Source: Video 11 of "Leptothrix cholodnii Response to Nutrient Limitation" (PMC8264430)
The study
The authors grow the filamentous, sheath-forming bacterium Leptothrix cholodnii SP-6 in shallow microfluidic chambers and film how cell chains grow when single nutrients are withheld from the synthetic medium MSVP.

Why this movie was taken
It tests calcium removal by a chelator, without changing the chloride in the medium. Filaments are grown in full MSVP for 12 h, then the medium is replaced with MSVP + 3 mM EGTA (a calcium chelator). Part A is before EGTA and part B after; the parts appear to follow one another, and the first frame is the title card "Movie S11 A". The images are greyscale transmitted light with no fluorescent marker. The chamber is 100 × 100 µm and about 1.3 µm high, so filaments grow in one plane; its outline is the square border. A clock is printed at top left, but its units and zero point are not stated. Frame intervals in the study were 5–300 s; the interval here is not given. The black scale bar has no printed length; it is about a tenth of the chamber width.

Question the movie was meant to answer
How do the filaments look and grow before and after EGTA is added, and does anything differ between the two parts?

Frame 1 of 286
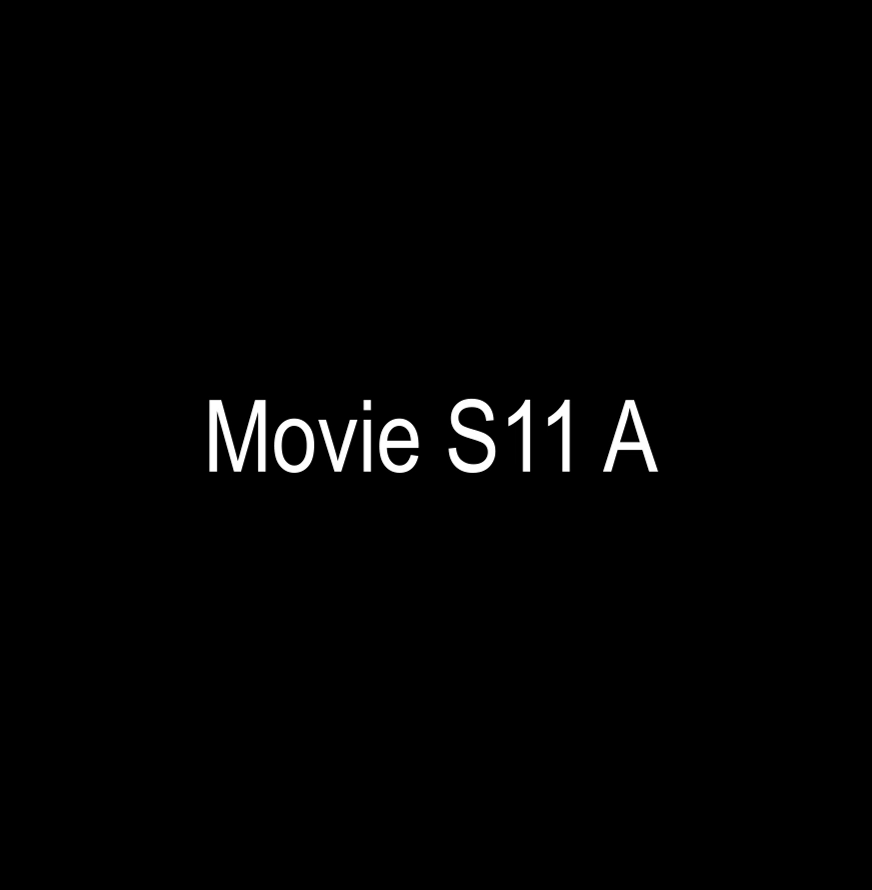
*Leptothrix cholodnii* SP-6 grows as chains of rod-shaped cells joined end to end inside a shared tubular sheath. In other work, the sheath has been shown to be a mesh of secreted nanofibrils, built from a cysteine-containing glycoconjugate and assembled around the chain. Cells along the filament take up nutrients, elongate and divide but stay in line, so the whole chain lengthens. In a chamber about 1.3 µm high, this growth should be confined to one plane, so long chains have to bend.

The experiment probes calcium. In Gram-negative bacteria generally, divalent cations bridge the negatively charged lipopolysaccharides of the outer membrane, and calcium can also crosslink secreted polymers and support adhesion proteins. It could therefore matter for holding cells together or for keeping the sheath intact, as well as for growth itself. EGTA binds calcium far more tightly than magnesium and leaves chloride unchanged, so a difference after its addition would point mainly to calcium, although it can also bind some trace metals.

No cells are visible yet: this frame is only the title card for part A, the stage in full MSVP before EGTA. The filaments' state and growth rate, the baseline for part B, cannot be judged until the images begin.

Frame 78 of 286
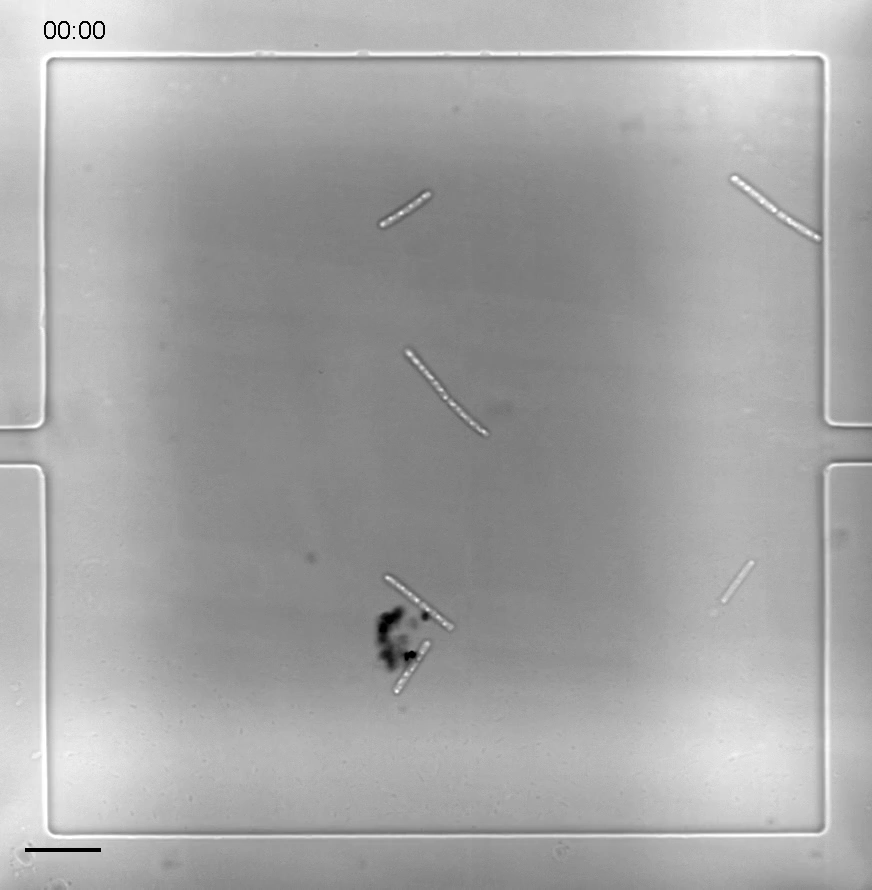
The chamber holds six short, separate *L. cholodnii* chains, apparently the starting population for part A, since the clock reads 00:00 and only the part A title has been shown. Taking the chamber as 100 µm wide, the chains span roughly 6–15 µm, so each probably contains only a few cells. The longest chains bend slightly near a visible break in the middle, probably a septum or a junction between daughter cells that have divided but stayed joined.

The cells carry rows of bright refractile granules, probably carbon-storage polyhydroxybutyrate, which *Leptothrix* is known to accumulate, though polyphosphate is possible. These would suggest reserves from earlier growth, but not whether the cells are growing now. No sheath is resolved around them; a thin young nanofibril layer would give little contrast in transmitted light.

Most chains have free space at both ends, while one already meets a side wall. With only this time point, the growth rate is still unknown.

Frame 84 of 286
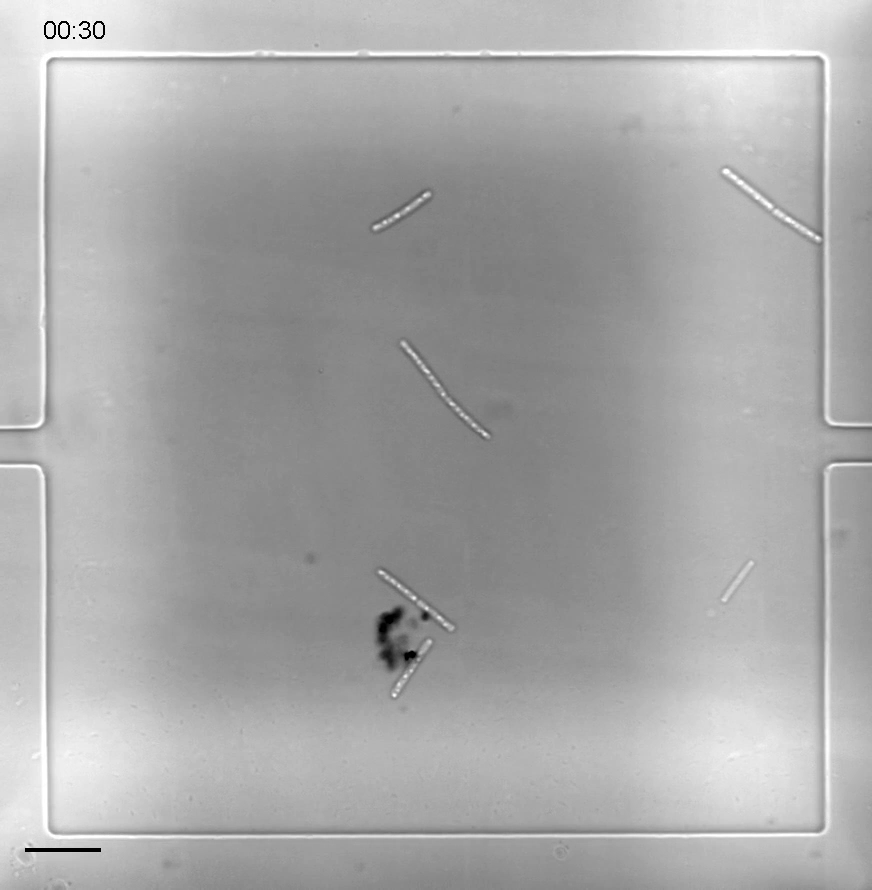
Five of the six chains are now growing, while the sixth, the short pale one near the side wall, is not. The active chains have lengthened by about 11–16% and kept their width. This fits cells inserting new wall and elongating all along the chain, though individual septa cannot be followed at this resolution. No chain has broken.

This rate also settles the clock: it must read hours:minutes, with 5 min per frame, since minutes:seconds would imply doubling in about 3 min. The extrapolated doubling time is roughly 2.5–3 h.

Several chains advance mostly at one end. The topmost extends almost entirely at its end away from the wall-touching chain, and the wall-touching chain extends at its free end. The slower end is probably held by adhesion or blocked by the wall, so that elongation pushes the other outward; growth concentrated near one tip is not excluded. In other work on this species, chains elongated from one end when nanofibrils capped a cell pole, and from both when nanofibrils surrounded the cell waist (PMC12834610).

The pale chain shows few refractile granules and is probably lagging, damaged or dead.

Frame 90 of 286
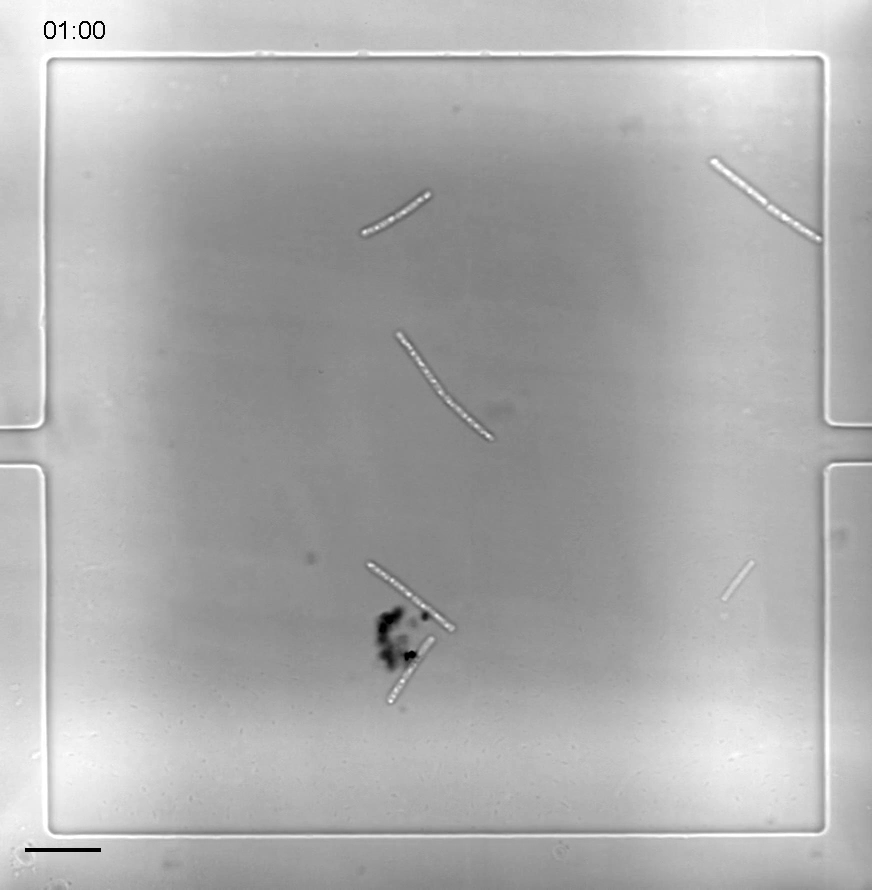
The five active chains keep elongating at the same pace. Each gains another 11–17% in 30 min without thickening or breaking, so their cells are in steady, roughly exponential growth in full MSVP, with no sign of a nutrient limit. This is the baseline for the EGTA comparison.

The wall-touching chain helps show where growth occurs. Its mid-chain junction moves away from the wall while the wall end stays put, and the segments on both sides lengthen by a similar fraction. Cells throughout the chain are therefore adding envelope, which weakens the tip-growth alternative. Each cell pushes its neighbours along, so the free tip travels farthest.

The topmost chain and the upper of the two lower neighbours still extend almost wholly at one end, so the other end is probably anchored, perhaps by adhesive sheath material that remains unresolved here. The pale chain again adds no measurable length, making a brief lag less likely than damage or dormancy.

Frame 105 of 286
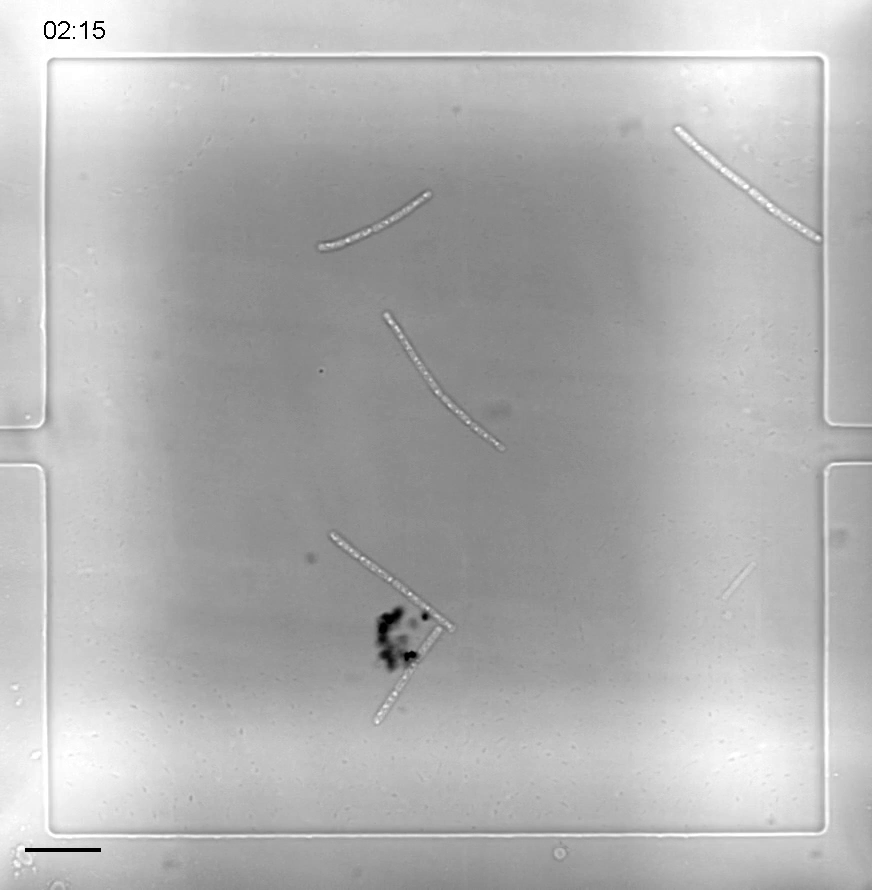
The five active chains keep growing in full MSVP, but they now differ clearly in pace. Over 75 min the topmost chain lengthens by more than half (about 10 to 16 µm) and the lowest by about half. The wall-touching chain gains about a third, and the central one only about a quarter. The corresponding doubling times, roughly 2 to 3.5 h, revise my earlier claim of one shared pace. Because medium and chamber are shared, the spread probably reflects differences between cells, perhaps some slow or non-growing cells in the central chain, rather than nutrient shortage.

All five chains stay unbroken and keep their width, so daughter cells remain joined as the envelope expands. The topmost and wall-touching chains still extend only from their free ends, and the topmost curves as it advances, consistent with anchoring. The lowest chain pushes out both ends, one nearly reaching its neighbour's flank.

The pale chain again does not grow. The finer-looking granules coincide with a focus shift, so they do not show that reserves are being consumed.

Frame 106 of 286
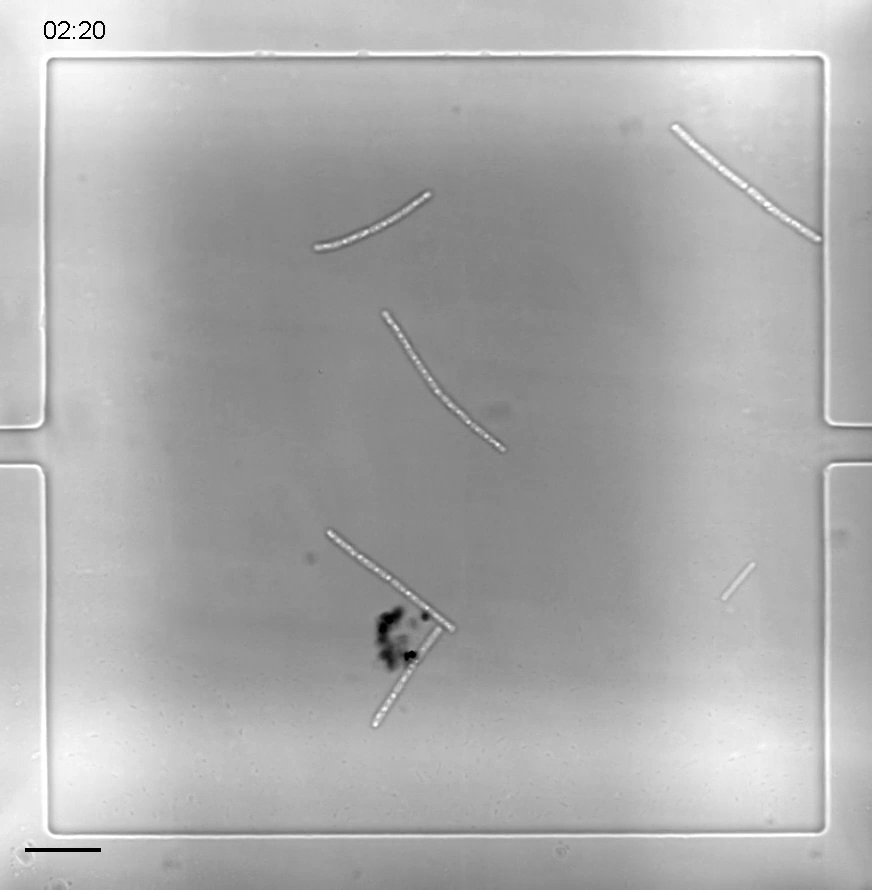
The five active chains are still elongating in full MSVP. Over these 5 min each adds roughly 2–3% (about 0.3–0.5 µm), which is what doubling times of 2–3.5 h predict, so growth continues without an abrupt slowdown or pause. Steps this small are close to the measurement limit and cannot rank the chains again.

The wall-touching chain again advances only at its free end, and the topmost chain only at the end farther from its apparent anchor. The lowest chain now gains mainly at its free end, while its other end stays beside its neighbour's flank. That neighbour may be starting to block it, but one interval cannot establish this.

The wall-touching chain's junction looks sharper and the granules brighter, but focus shifted at the same time, so neither shows new septation or storage. No chain separates, and the pale chain still does not grow.

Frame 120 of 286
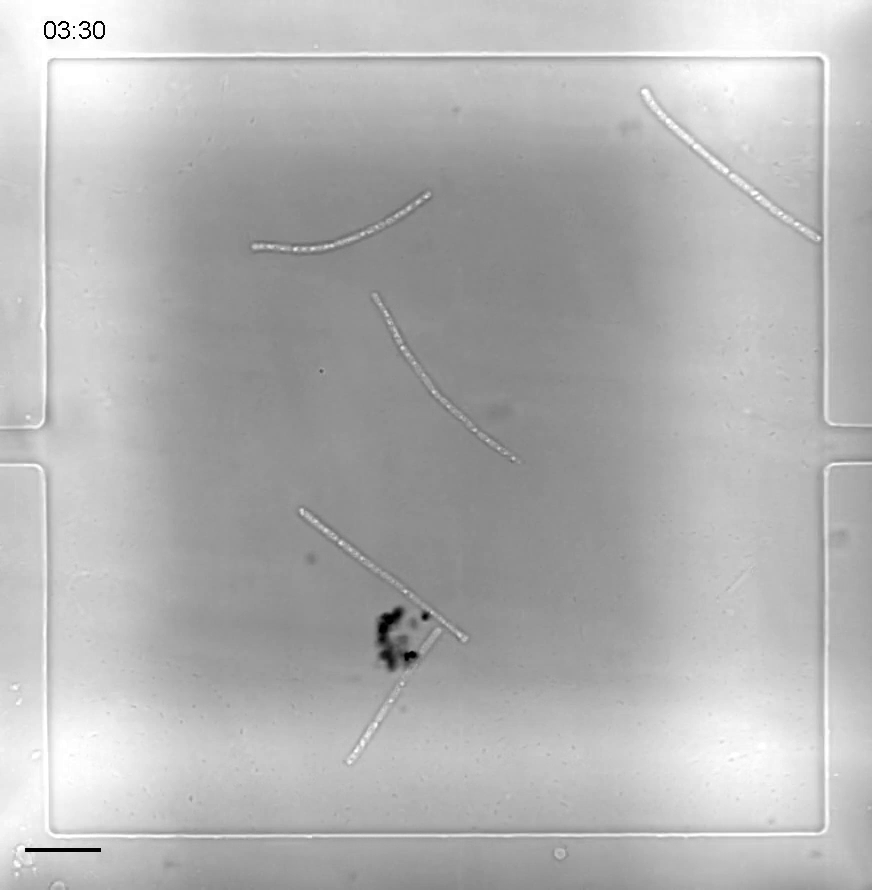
The five active chains keep growing in full MSVP, with the same spread in pace and no sign of a nutrient limit. Over 70 min the topmost chain lengthens by about half (roughly 16 to 25 µm, doubling in about 2 h), the two lower chains by well over a third, the wall-touching chain by about a quarter, and the central one by slightly less. That the central chain stays slowest suggests lasting differences between chains.

The topmost chain still advances only from its free end, bending more as it slides along its own path, as expected if cells behind push it from a held end. The lowest chain's inner end stays beside its neighbour's flank while all its gain appears at the outer end, strengthening the case for blocking.

That neighbour now changes how it extends. Its inner end hardly moves until about 03:00, then slides about 2 µm past the contact by 03:30, so the chain now lengthens at both ends. Its hold was probably an adhesion that gave way as growth pressure built up, rather than a permanent anchor.

No chain separates. The pale chain's near disappearance coincides with a late focus shift, so it is not evidence of lysis.

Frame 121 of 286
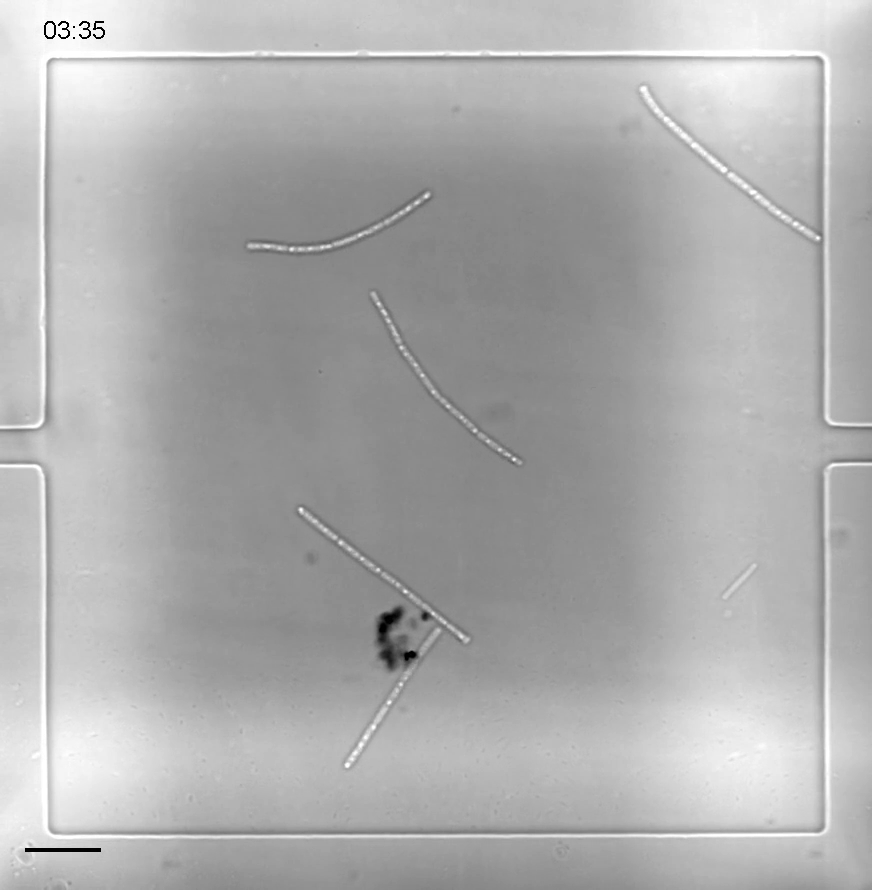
The five active chains are still elongating in full MSVP, by roughly 0.4–0.8 µm each (about 2–3%) in 5 min, with no sudden change in pace and no separation of cells. The topmost chain again lengthens only at its free end while the opposite end stays put. The central chain moves outward at both ends, as expected if its cells push against each other without either end being held. The lowest chain's inner end remains against its neighbour's flank and its gain goes to the outer end, consistent with blocking.

The pale chain is clearly visible again now that focus has returned, intact and in nearly the same place, which confirms that it had not lysed. Compared with 00:00 it is about a tenth shorter and has turned by about 7°. It has therefore kept its envelope for over 3.5 h while shrinking slightly, so it is dormant or dead but structurally preserved; these images cannot tell which. The slow turning suggests that it is only loosely held to the surface.

The sharper granules in the growing chains come with the same refocus and do not show new storage.

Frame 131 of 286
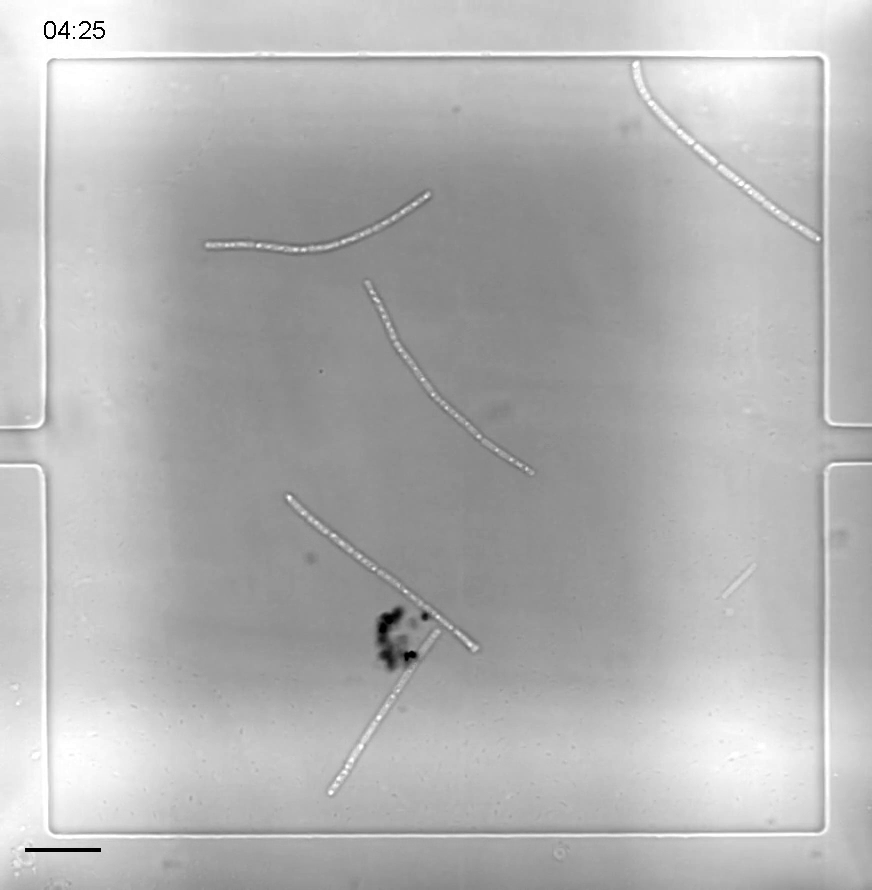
The five active chains are still growing in full MSVP, but their relative growth rate seems to be falling. In 50 min the topmost gains about 22%, the lowest 19%, the upper of the two lower neighbours 14%, and the central and wall-touching chains 9–13%. Doubling would now take roughly 3–6 h, longer than my earlier estimates. Extension is steady, so there is no abrupt stop. Cell-level slowing, friction along longer chains or measurement error could contribute; nutrient depletion is not established.

The wall-touching chain's free end has almost reached the adjacent wall and curves sharply. With both ends soon confined, further elongation should make it buckle. The lowest chain still gains only outward, away from its neighbour's flank, while that neighbour and the central chain extend at both ends. The topmost's advancing end heads toward the nearest side wall.

No chain separates, and the pale chain remains unchanged.

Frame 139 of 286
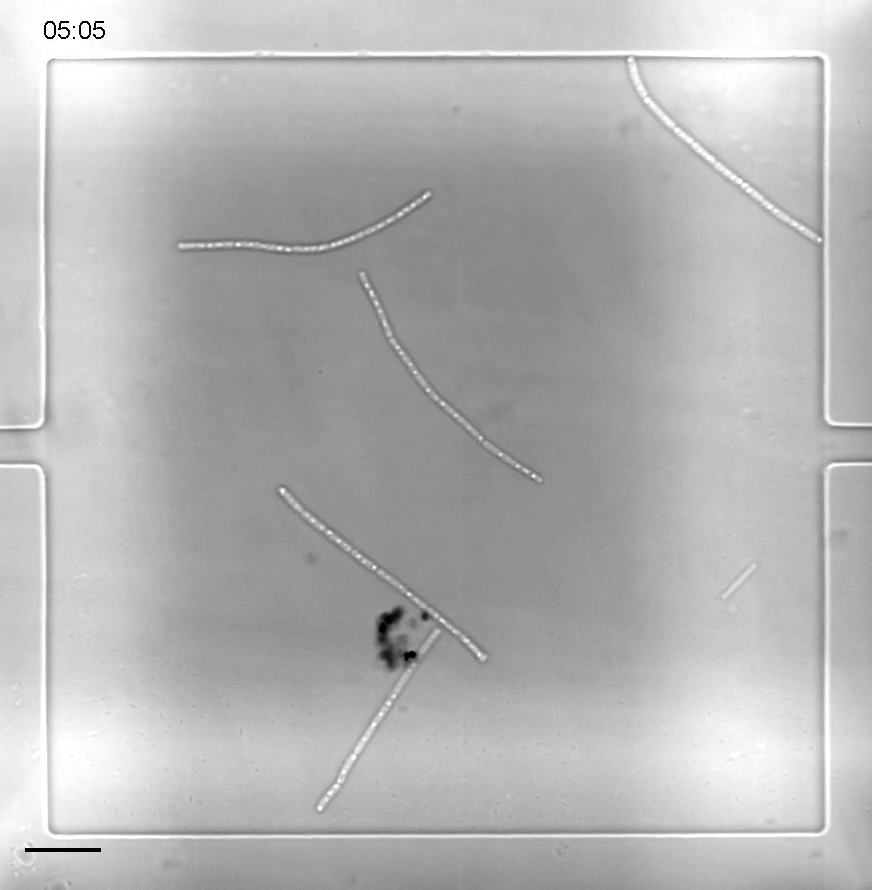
The growing chains are still lengthening in full MSVP, but their relative growth has slowed again. In 40 min the topmost gains about 11% (roughly 31 to 34 µm), the lowest about 9–10%, and the upper of the two lower neighbours and the central chain about 8–10%. Doubling would now take roughly 4.5–6 h. The topmost chain also adds fewer micrometres per minute than before. Because separate chains slow together, a shared cause, such as changing medium, becomes more plausible, though friction and measurement error remain possible. The spread between chains has narrowed, so my earlier idea of lasting differences in pace looks weaker.

The wall-touching chain gains only about 3% as its free end reaches the second wall and its end segment steepens. It has not clearly buckled. Compression may be resisting elongation, but this small change could also be slower growth.

The lowest chain still advances only outward, and a slight sideways kink develops at a junction near its outer end. The cells there stay joined, but growth can evidently start to displace a junction even in full medium. No chain separates, and the pale one remains intact without growing.

